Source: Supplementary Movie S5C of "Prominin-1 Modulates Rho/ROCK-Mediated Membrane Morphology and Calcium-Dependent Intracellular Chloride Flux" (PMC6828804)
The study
The authors study the membrane protein Prominin-1 (Prom1/CD133) in cultured cells, looking at cell shape, Rho/ROCK signalling and intracellular chloride.

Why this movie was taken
It is one of three matched recordings of wild-type mouse embryonic fibroblasts (MEFs) treated with DMSO (A), the ROCK inhibitor Y-27632 (B) or the Rho inhibitor C3 (C). This one is C3, 0.5 µg/ml for 2 hours, given together with the dye MQAE. MQAE is a chloride indicator quenched by chloride, so its signal is brighter when intracellular chloride is lower. The cells are in Krebs-HEPES buffer, and the calcium ionophore A23187 (5 µM) is added at time 0 to provoke calcium uptake. Single grey-scale panel, confocal microscope. Images are 1 min apart, up to 15 min after ionophore; the 16 frames fit 0 to 15 min, but no clock is printed. Scale bar 10 µm.

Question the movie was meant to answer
How does MQAE fluorescence in C3-treated wild-type MEFs behave over time after the ionophore is added?

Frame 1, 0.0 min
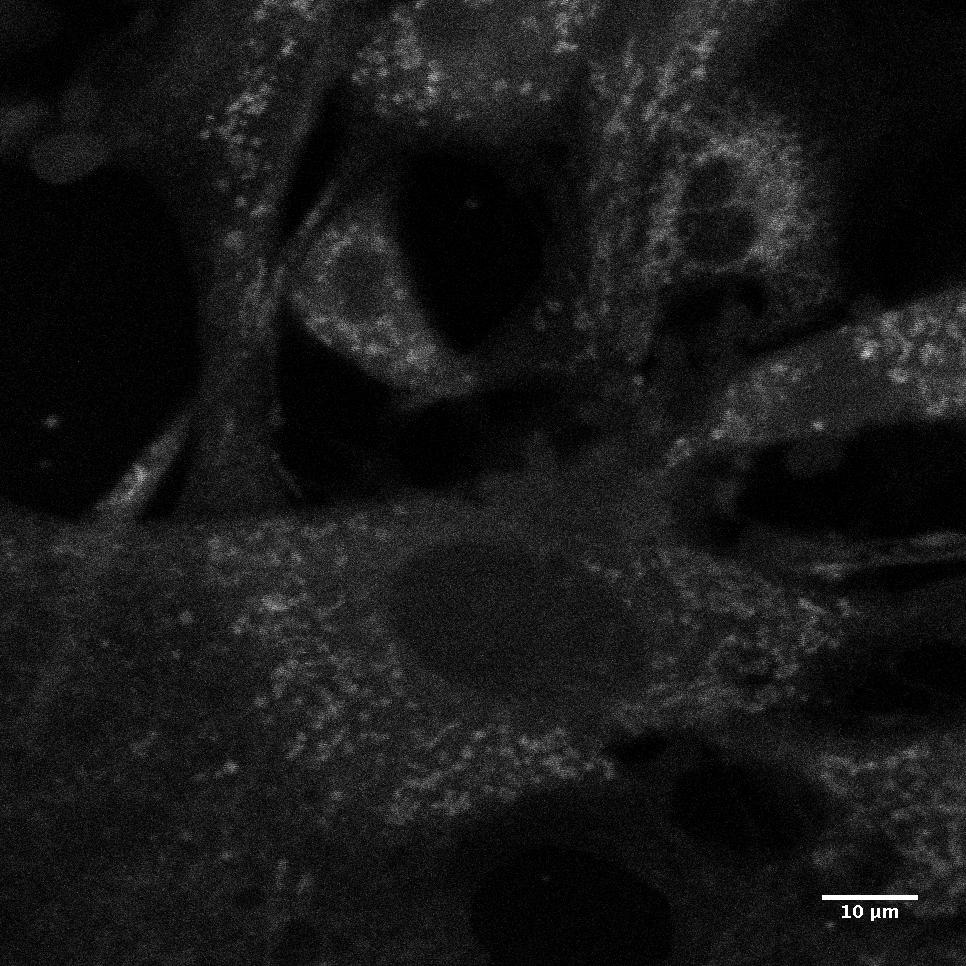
These fibroblasts hold chloride at a level set by the balance between transporters that load it, typically NKCC1 in mammalian cells, and channels that let it out. MQAE reports that balance inside the cell, because chloride ions quench the dye on collision. A23187 will carry calcium across the membrane; in many cells, raised calcium opens chloride channels such as the TMEM16 family, and if chloride leaves, MQAE should brighten. C3 inactivates Rho by ADP-ribosylation, upstream of ROCK and actomyosin contraction, so the recording asks whether that chloride response depends on Rho.

At ionophore addition the cells give a weak MQAE signal, which serves as the baseline. A broad, flat cell surrounds a large oval nucleus that is smooth and dimmer than the granular cytoplasm beside it, while narrower neighbours stretch between cell-free gaps. The perinuclear grains are probably dye concentrated in mitochondria or vesicles, so they need not mean locally low chloride. The compact and elongated cells look brighter than the flat one, but dye load and cell thickness could explain this as well as chloride, so change within each cell is the safer measure. The slender extensions would fit lowered Rho contractility, though fibroblasts also make them untreated.

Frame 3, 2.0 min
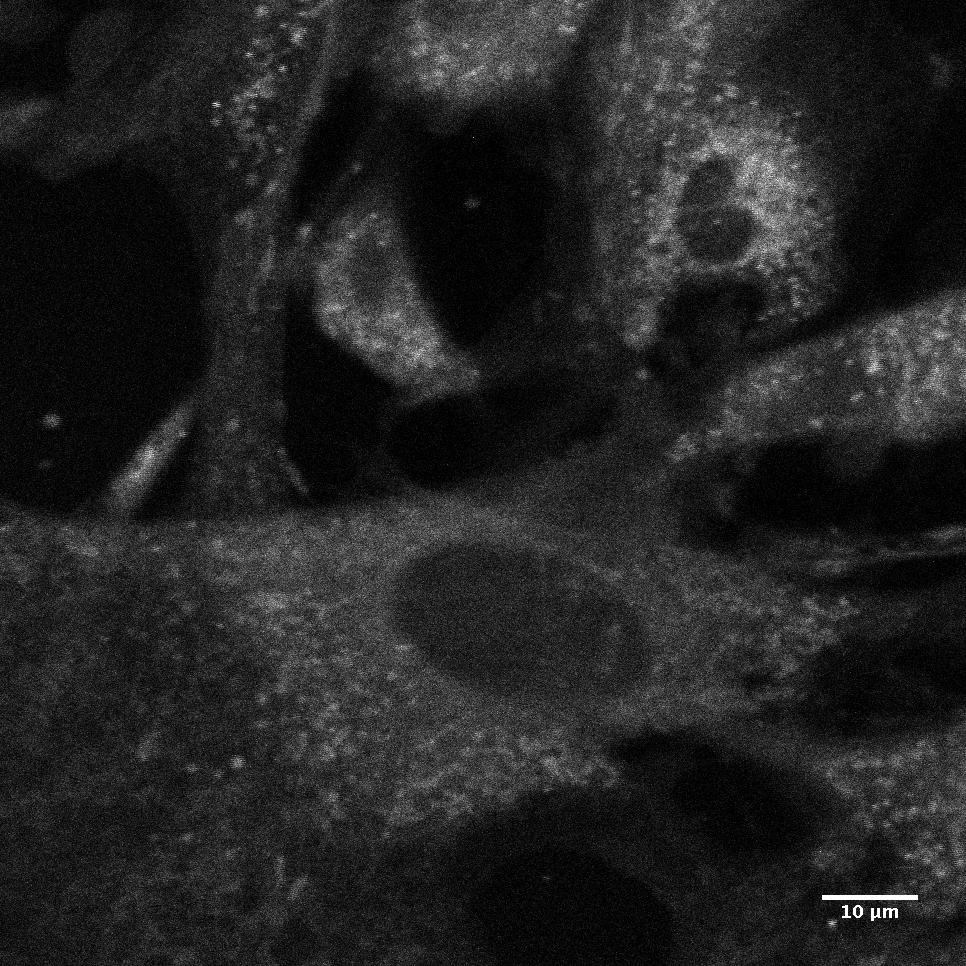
The fibroblasts are probably starting to lose chloride. MQAE rises only about a tenth in the first minute, then by roughly 40% in the second, reaching about 1.5 times baseline, while the cell-free gaps stay dark. In the second minute the rise is diffuse: the flat cell's cytosol brightens both between its grains and beside the nucleus, which gains a sharper outline. That pattern fits ionophore-delivered calcium opening chloride channels, with dye released from quenching as chloride leaves. It would mean Rho inhibition has not abolished the response, though only the DMSO recording can show whether C3 alters its size or speed.

The flat cell's grains behave differently. They blur mainly in the first minute, before most of the brightening, so a small focus shift or dye leaving organelles explains their loss better than a filling-in cytosol. The cell with two rounded dark compartments nearly doubles its signal. The compact cell draws its outer edge in by a couple of micrometres, but its total signal rises by about 40% as its area barely falls, so contraction alone cannot account for its brightening.

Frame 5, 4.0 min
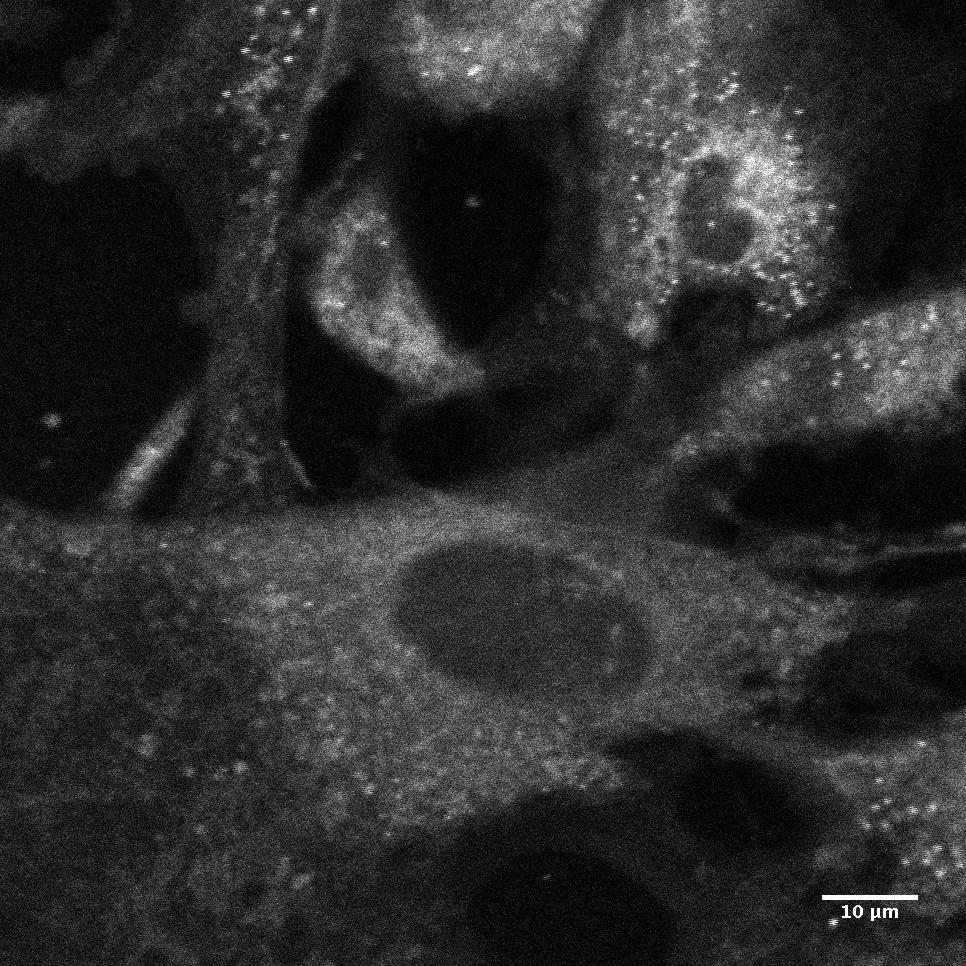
The fibroblasts continue to brighten, more slowly than in the second minute but steadily, to about twice their starting MQAE signal. The flat cell's perinuclear cytosol gains roughly 25–40% over two minutes and becomes smoother, and the compact cell gains about 30%. Its thin periphery gains less, under a fifth. Continued chloride loss under C3 would unquench MQAE this way, although a uniform cytosolic change should raise both regions alike.

The organelles now change too. In the cell with the lobed dark compartment, in the elongated cell below it and in the granular cell near the scale bar, discrete bright puncta sharpen by 3 min and stand out clearly at 4 min. Calcium overload can round up and fragment mitochondria, which might explain them; dye-rich vesicles or a focus shift could also contribute, so they are poor evidence of cytosolic chloride. The partition between the two dark compartments fades, suggesting one lobed or folded nucleus.

A small rounded bulge forms along the narrow cell facing the large gap, while a broad one beneath the elongated cell withdraws. They resemble blebs, which would imply that some cortical contraction persists, perhaps through calcium-activated myosin light-chain kinase. Rounded bulges already stood at these cells' margins at ionophore addition, so calcium did not start them all.

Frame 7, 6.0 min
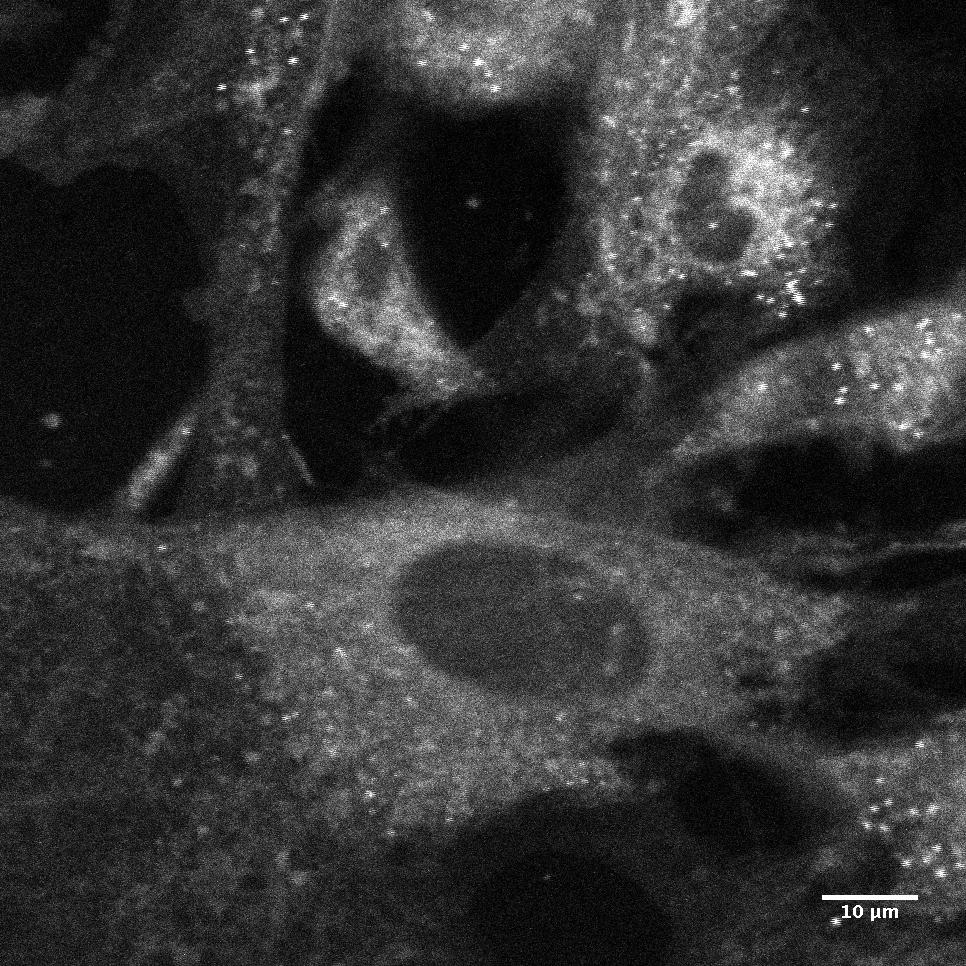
The fibroblasts keep brightening under C3, with no sign of a plateau near their nuclei. The flat cell's perinuclear cytosol gains another fifth or so, about as much as the elongated cell, and the compact cell gains nearly 15%; the flat cell's thin periphery slows to under 10%. MQAE now stands at about 2.4 times baseline across the cells. In neurons, intracellular MQAE is quenched with a constant of only about 3–9 per molar [PMC2526990, PMC4678706], so losing even 80 mM chloride would less than double the signal. Unless these fibroblasts' dye is far more sensitive, chloride exit can explain only part of the rise; dye moving or concentrating, focus and display scaling could supply the rest.

The elongated cell adds more and brighter puncta, and those of the lobed-nucleus cell gather into a tight cluster at its lower margin as others fade. This fits vesicles or rounded mitochondria moving and clustering under calcium load, though a small focus shift probably contributes, since grains also appear along the neighbouring gap border.

The cells also remodel their edges. Fine threads become distinct at the compact cell's tail, resembling retraction fibres, and the short bright process beside the large gap shortens by roughly 1–2 µm, mostly in the last minute. Some retraction therefore seems to continue despite Rho inhibition.

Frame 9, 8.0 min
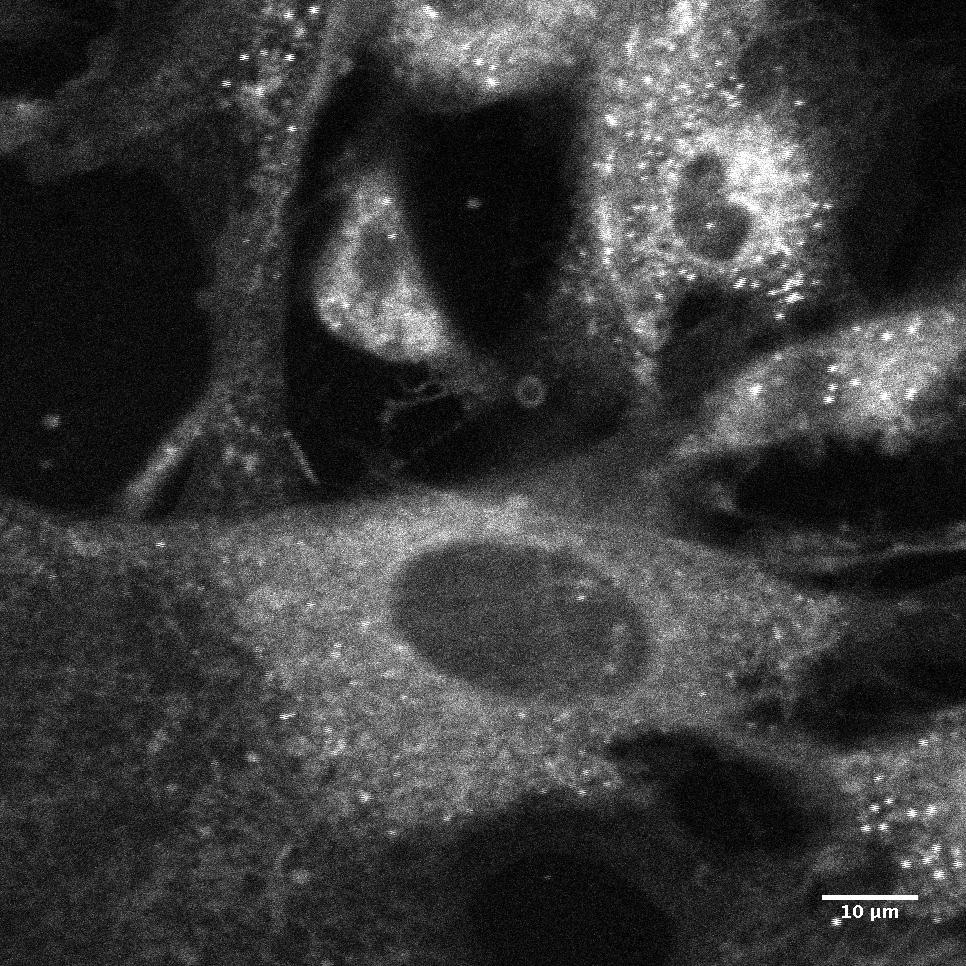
The fibroblasts go on brightening at an even pace, through both the seventh and the eighth minute. The flat cell's perinuclear cytosol gains 13–28% over the two minutes without a step, and the elongated and lobed-nucleus cells also rise while the gaps stay dark. The flat cell's thin periphery adds only a few per cent and is nearly level. Continuing chloride loss would brighten the whole cytosol, so this split suggests that dye redistribution, cell thickness or focus near the nucleus adds to any chloride signal. A dimmer oval, probably the nucleus, begins to show in the elongated cell.

The compact cell pulls in its lower tail, mostly by 7 min, and loses about a sixth of its imaged area, leaving branched threads that strengthen the retraction-fibre reading. Its mean MQAE signal rises while its total hardly changes, so its brightening here is mainly dye drawn into a smaller, thicker body. Finger-like bulges on the elongated cell's underside become prominent at 7 min and blunter at 8 min, fitting dynamic blebs and some remaining contractility. A hollow ring about 3 µm wide appears beside the retracted tail at 8 min, possibly a membrane vesicle with a dye-poor interior; its origin is not visible.

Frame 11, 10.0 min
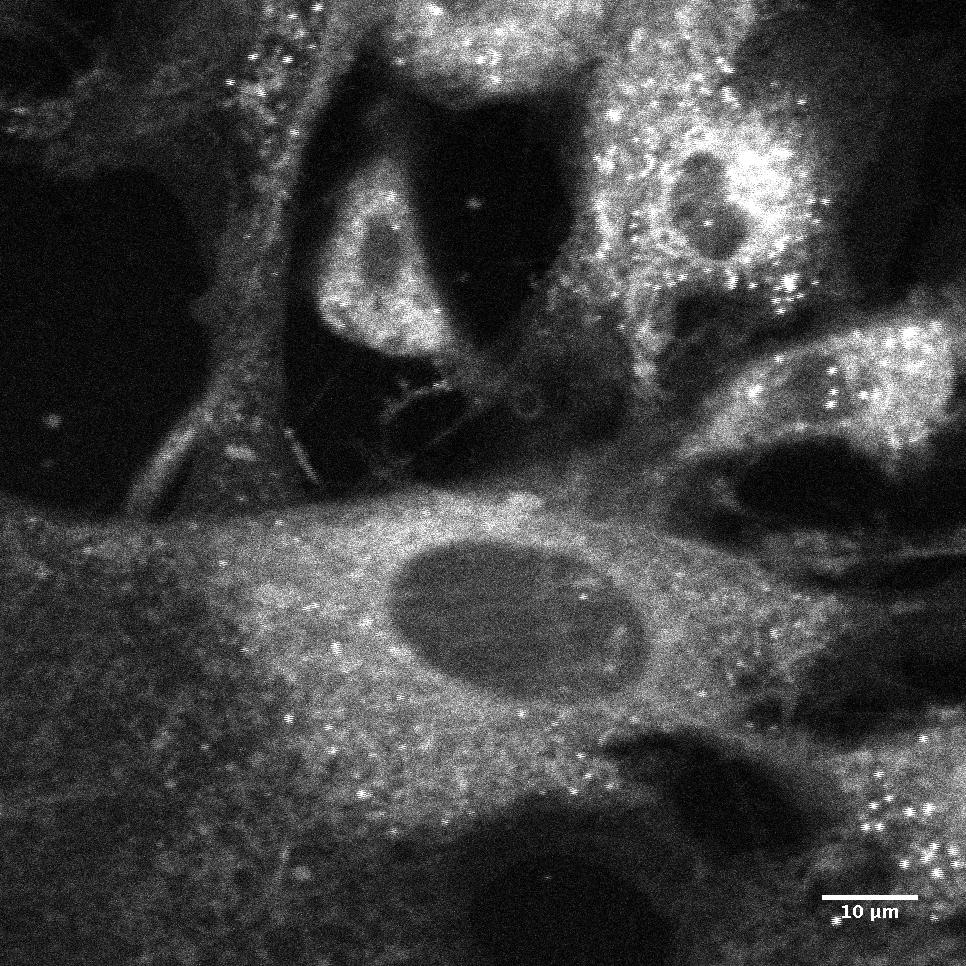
The fibroblasts keep brightening near their nuclei, while different parts of one cell now diverge. The flat cell's perinuclear cytosol gains another 11–19% with its outline barely moving, close to the elongated cell's gain of about a fifth, but its nucleus gains only 8% and its thin periphery has stopped rising. Chloride should even out within one cytosol in seconds, so chloride loss alone should not leave one region climbing and another flat. Further exit remains possible, but local dye binding, thickness or focus probably shapes this late phase. The cytosol beside the lobed nucleus reaches display saturation over a growing patch, so further unquenching there will be hard to see. The nuclei of the elongated and compact cells stand out more clearly because the surrounding cytoplasm is brighter.

The elongated cell also changes shape. Its separate bulges are gone by 9 min, replaced by one pointed projection with a bright tip that blunts by 10 min, while its far end draws in and rounds. This looks like retraction from an attachment, so residual contractility or adhesion loss could thicken the cell and concentrate its dye; its rise cannot be assigned to chloride alone. The hollow ring becomes fainter, perhaps by drifting out of focus or losing dye.

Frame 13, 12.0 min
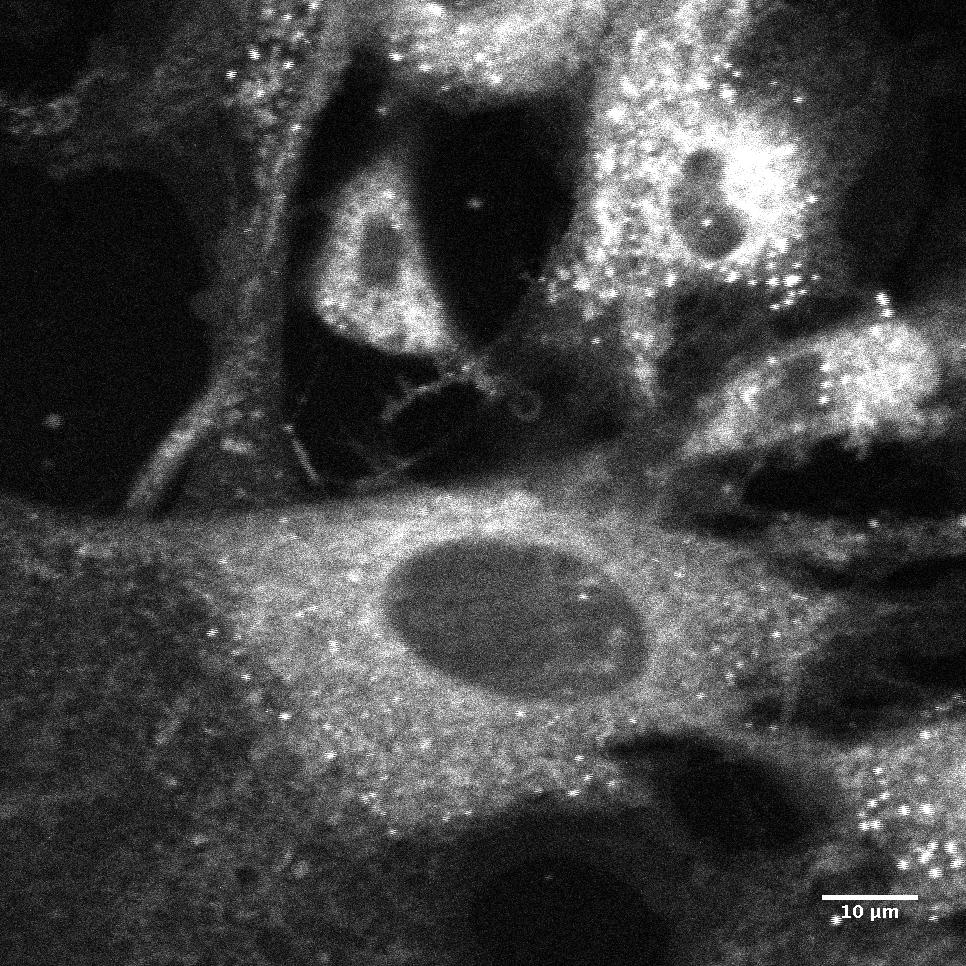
The fibroblasts still brighten near their nuclei, but more slowly. The flat cell's perinuclear cytosol gains 7–15% without a change in outline and the compact cell about 7%, while the flat cell's thin periphery stays level and its nucleus nearly so. A little further chloride loss could contribute, although it should show in the periphery too. The lobed-nucleus cell's saturated zone more than doubles in area, so its true rise cannot be judged.

The elongated cell blebs again: several rounded, dye-filled bulges about 2–3 µm wide stand along its underside at 11 min, then shrink into an irregular fringe by 12 min as its far end rounds further. In other cells, blebs form when cortical pressure detaches membrane, and they retract once actomyosin reassembles beneath it. This quick turnover therefore suggests that C3 leaves some contractility, through incomplete Rho block or calcium-driven myosin activation. Rounding could also concentrate this cell's dye.

The hollow ring and retraction fibres sharpen together, so the ring's earlier fading was more likely defocus than dye loss. The same shift may reveal the extra puncta along the lobed-nucleus cell's lower margin.

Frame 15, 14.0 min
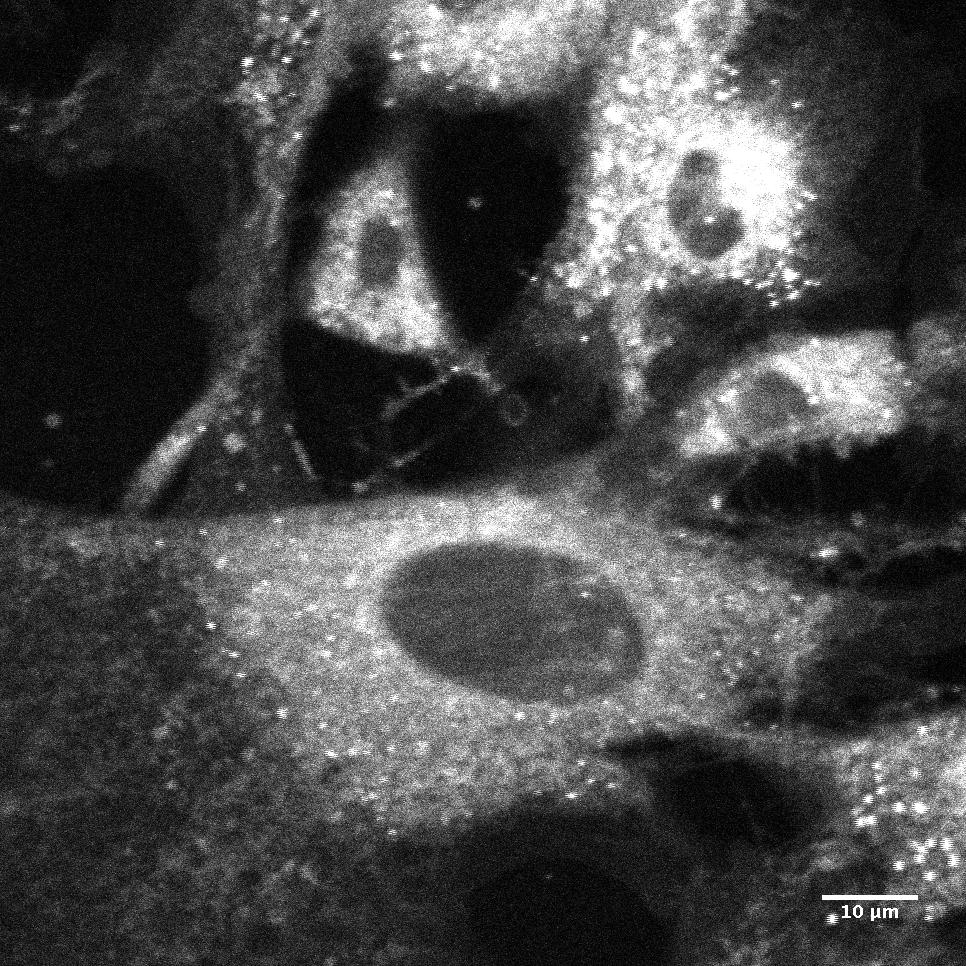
The fibroblasts hold their raised MQAE signal, and the rise ends. The flat cell's perinuclear cytosol still gains a few per cent by 13 min, most clearly to either side of its nucleus, then stays level at 14 min; its nucleus and periphery barely change. Chloride exit and uptake may now be in balance, though dye saturation or bleaching could also flatten the signal. There is no sign of return to baseline. The lobed-nucleus cell still brightens, its display-saturated cytosol wrapping further around the nucleus, so cells remain out of step.

The elongated cell changes shape most. Its far end bulges irregularly at 13 min and forms a blunt edge by 14 min, having drawn in by about 2–3 µm over the two minutes and left a narrow dark cleft beside a dimmer neighbour. Its nucleus becomes a clearer oval, partly perhaps through rounding or a focus shift. Short bulges persist along its underside, and faint threads appear in the gap below, probably retraction fibres. Adhesion loss with residual contractility would explain this, and thickening could again inflate its MQAE signal.

